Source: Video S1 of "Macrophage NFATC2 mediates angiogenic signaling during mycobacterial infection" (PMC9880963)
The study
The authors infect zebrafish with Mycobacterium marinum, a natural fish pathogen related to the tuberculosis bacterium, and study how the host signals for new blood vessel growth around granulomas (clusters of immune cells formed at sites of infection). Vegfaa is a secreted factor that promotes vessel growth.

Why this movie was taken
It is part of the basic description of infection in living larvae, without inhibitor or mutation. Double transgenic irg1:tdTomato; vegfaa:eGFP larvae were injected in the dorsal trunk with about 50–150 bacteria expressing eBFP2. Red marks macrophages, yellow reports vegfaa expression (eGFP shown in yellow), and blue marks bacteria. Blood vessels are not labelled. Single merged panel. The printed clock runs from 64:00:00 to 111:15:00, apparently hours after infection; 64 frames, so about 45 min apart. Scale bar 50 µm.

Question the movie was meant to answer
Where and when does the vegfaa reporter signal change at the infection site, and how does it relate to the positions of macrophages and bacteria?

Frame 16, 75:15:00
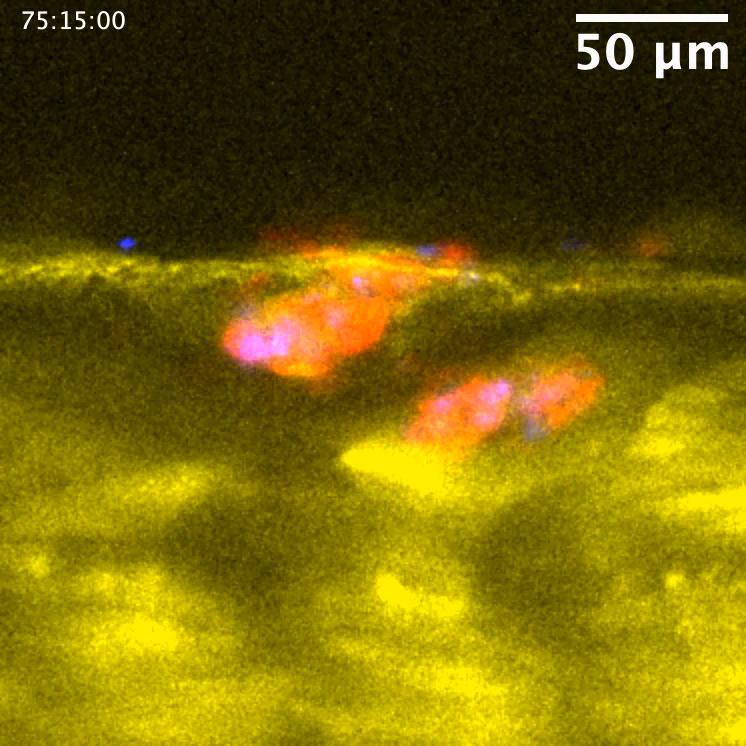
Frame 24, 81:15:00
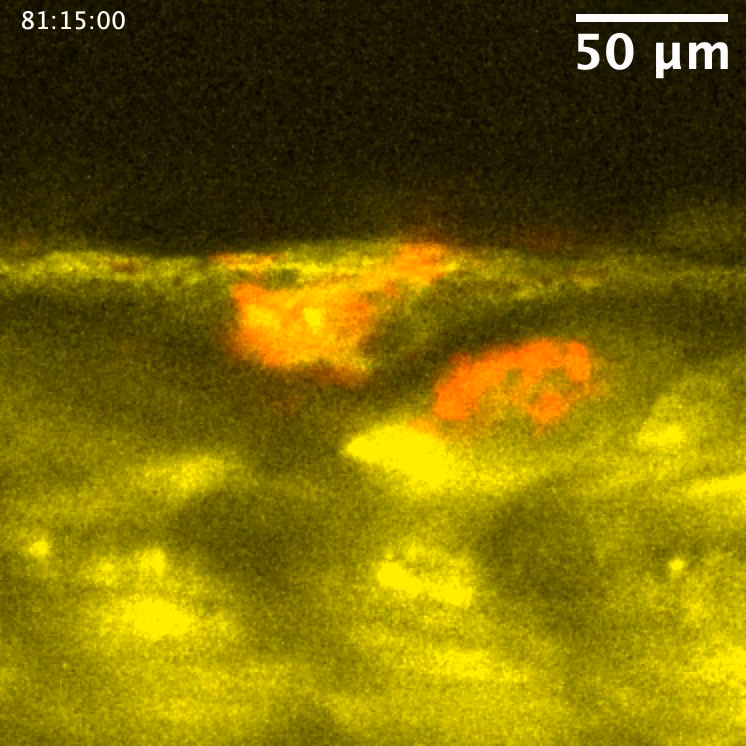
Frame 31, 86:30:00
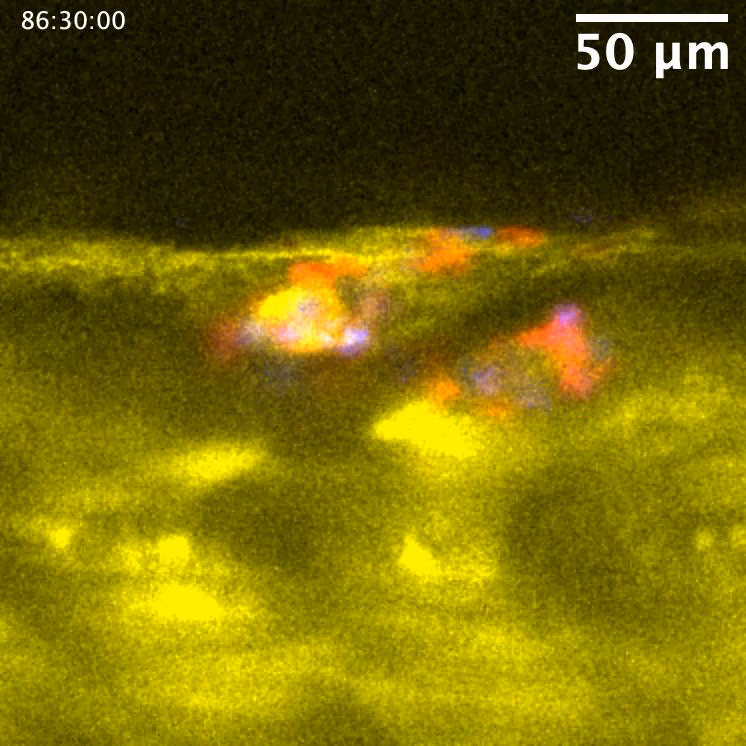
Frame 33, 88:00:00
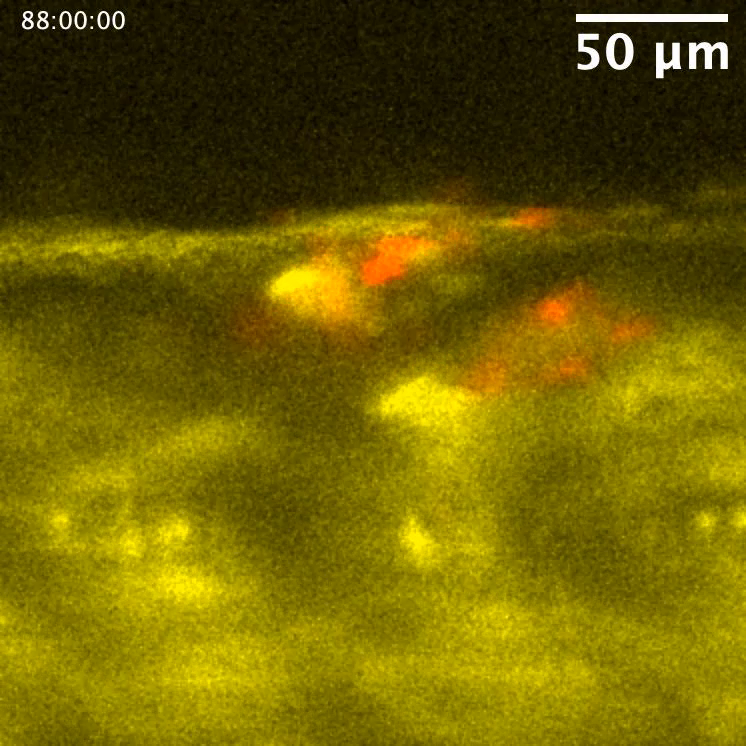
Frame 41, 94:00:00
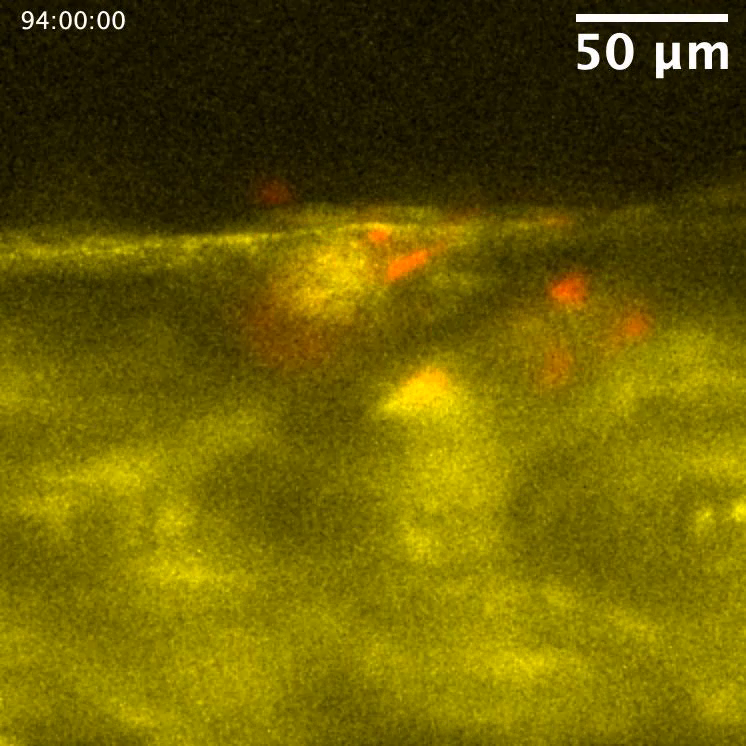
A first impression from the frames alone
Neighbouring infected macrophage clusters turn on the vegfaa reporter at very different times. Seen: both clusters carry M. marinum from frame 1. The skin-side core gains persistent reporter from about 76 h and fills with it by 86:30, while the muscle-side macrophages stay reporter-poor although bacteria-laden (for example 79:45 and 84:15). A reporter patch strengthens at the muscle side only after about 106 h. Inference: bacteria and macrophages are not sufficient at one time point, so a local threshold such as oxygen, bacterial state or macrophage maturation may gate induction. Muscle beside the second cluster could supply vessels and oxygen, or Vegfaa from its own strong expression, and so delay its need to respond.

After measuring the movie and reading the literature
Neighbouring infection clusters switch on vegfaa hours apart
In one living fish, one of two neighbouring clusters of bacteria-filled immune cells switched on a blood-vessel-growth reporter about 20 hours before the other, and the movie cannot show why.

What cannot be shown comes first. This is one pair of clusters in one fish, and the only other movie has no vegfaa reporter. Cause is untested: oxygen, vessels and true bacterial load are not measured. A direct test of the simplest cause also failed. Inside the early cluster, bacteria-rich patches were not the yellower ones at onset (correlations 0.21, -0.35 and 0.06 at 75-80 h), although they were at 84 h.

What is seen is a clear difference in timing. Both clusters contain bacteria and macrophages at 64 h. After removing the red display's contribution, the skin-side cluster rises at 75-77 h and roughly doubles by 79-87 h. The muscle-side cluster changes by 7-8 units, where a rise like its neighbour's would have been 67.

The muscle-side cluster responds later, at about 97-98 h and not after 106 h. At its unselected bacterial centre, yellow rises 45-48 units against 11±7.5 in control tissue. Some broader summaries cross only at 102-109 h, one never crosses, and one control area changed as much locally. The scene shifts at 86:30-89:00, so brightness cannot be compared across that break.

The first reader inferred that bacteria plus macrophages are not sufficient at one time. That fits this pair, but the authors say much the same: low-burden intracellular bacteria do not induce vegfaa. The tissue gate is unsupported. The early cluster began with about twice the blue signal, so load was unmatched. Load is not proved either, since total blue in that cluster fell before onset.

The source figure adds something useful. Both 80-hpi reporter arrowheads in Figure 1B mark the early cluster. The Figure 1C zooms match the late one by shape. In that late cluster the authors mark intracellular bacteria at 80 hpi, when I find no reporter rise, and extracellular bacteria at 96 hpi, about when I find the rise beginning. Taken cluster by cluster, this sequence fits their model in the late cluster. For the early cluster, containment before 75 h is not shown. The 96-hpi arrowhead falls on a muscle tip that was already bright.

The nearest independent paper opened links granuloma size to vessel growth in zebrafish, and macaque granulomas in one host are known to differ. Left as new is one measured example of about 20 h between neighbours, visible but unremarked in the paper. I judge different stages of one infection course most likely, at about 50%.

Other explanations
1. Hidden positive cells (about 20%): B held reporter-positive cells outside the view before 86 h, or muscle haze masked a weak response. For: z handling of the larval movie was not found in the passages read; B sits in bright muscle. Against: an A-sized gain would be about 13 baseline SD.
2. Local tissue gate, oxygen, vessels or muscle Vegfaa (about 15%). For: B abuts bright muscle; density alone failed as trigger; granuloma hypoxia coincides with vegfaa in earlier work cited in a check. Against: none of these is measured, load is unmatched, and promoter eGFP is not secreted Vegfaa.
3. Chance variation in macrophage state or age of recruited cells (about 15%). Nothing here separates it from explanation 1 or 2.
For the late patch alone: refocused muscle (about 15%). For: one control area changed as much; the scene changes at 86:30-89:00. Against: the unselected centroid test, position among bacteria and cell-like shape changes, and onset 8 h after the scene change.
Bleed-through making A's yellow (under 3%). Against: equally bright bacteria at 70:45 had low yellow; blue appears only every third frame while yellow persists; the separate yellow panel shows it.

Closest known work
PMC9880963 (source, opened): same fish; links vegfaa induction to bacterial concentration and escape, pooled over the site. Left as new: the two clusters differ by about 20 h.
PMC5362882 (opened), nearest independent paper: zebrafish trunk granulomas; size correlates with abnormal vessel length in wild type; reports others' finding that angiogenesis onset coincides with hypoxia and vegfaa. Differs: endpoint vessels at 5 dpi, no paired reporter timing.
PMC4303275 (opened): granulomas in one macaque are independent in cytokines and burden. Differs: species, readout, no live timing.
PMC12893048 (passages opened): HIF activity in M. marinum granulomas; no vegf match.
PMC5424202 (abstract only): granuloma fates vary within a host.
PMC4312197: tried, not in the open collection; unchecked.

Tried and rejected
Raw green as reporter: rejected, red display adds green. Mean-minus-ring for B before 75 h: rejected, ring includes bright muscle. Equal blue totals (746 in A at 75:15 and B at 84:15) as equal dose: rejected, projection and depth are unknown. Local density as the immediate trigger inside A: tested, not supported at onset. Late patch judged only at a selected maximum: replaced by an unselected centroid test. eBFP2 bleed-through: rejected. Absolute yellow across 86:30-89:00: not used. Searches for paired-granuloma vegfaa timing found no precedent, in open titles and abstracts only.

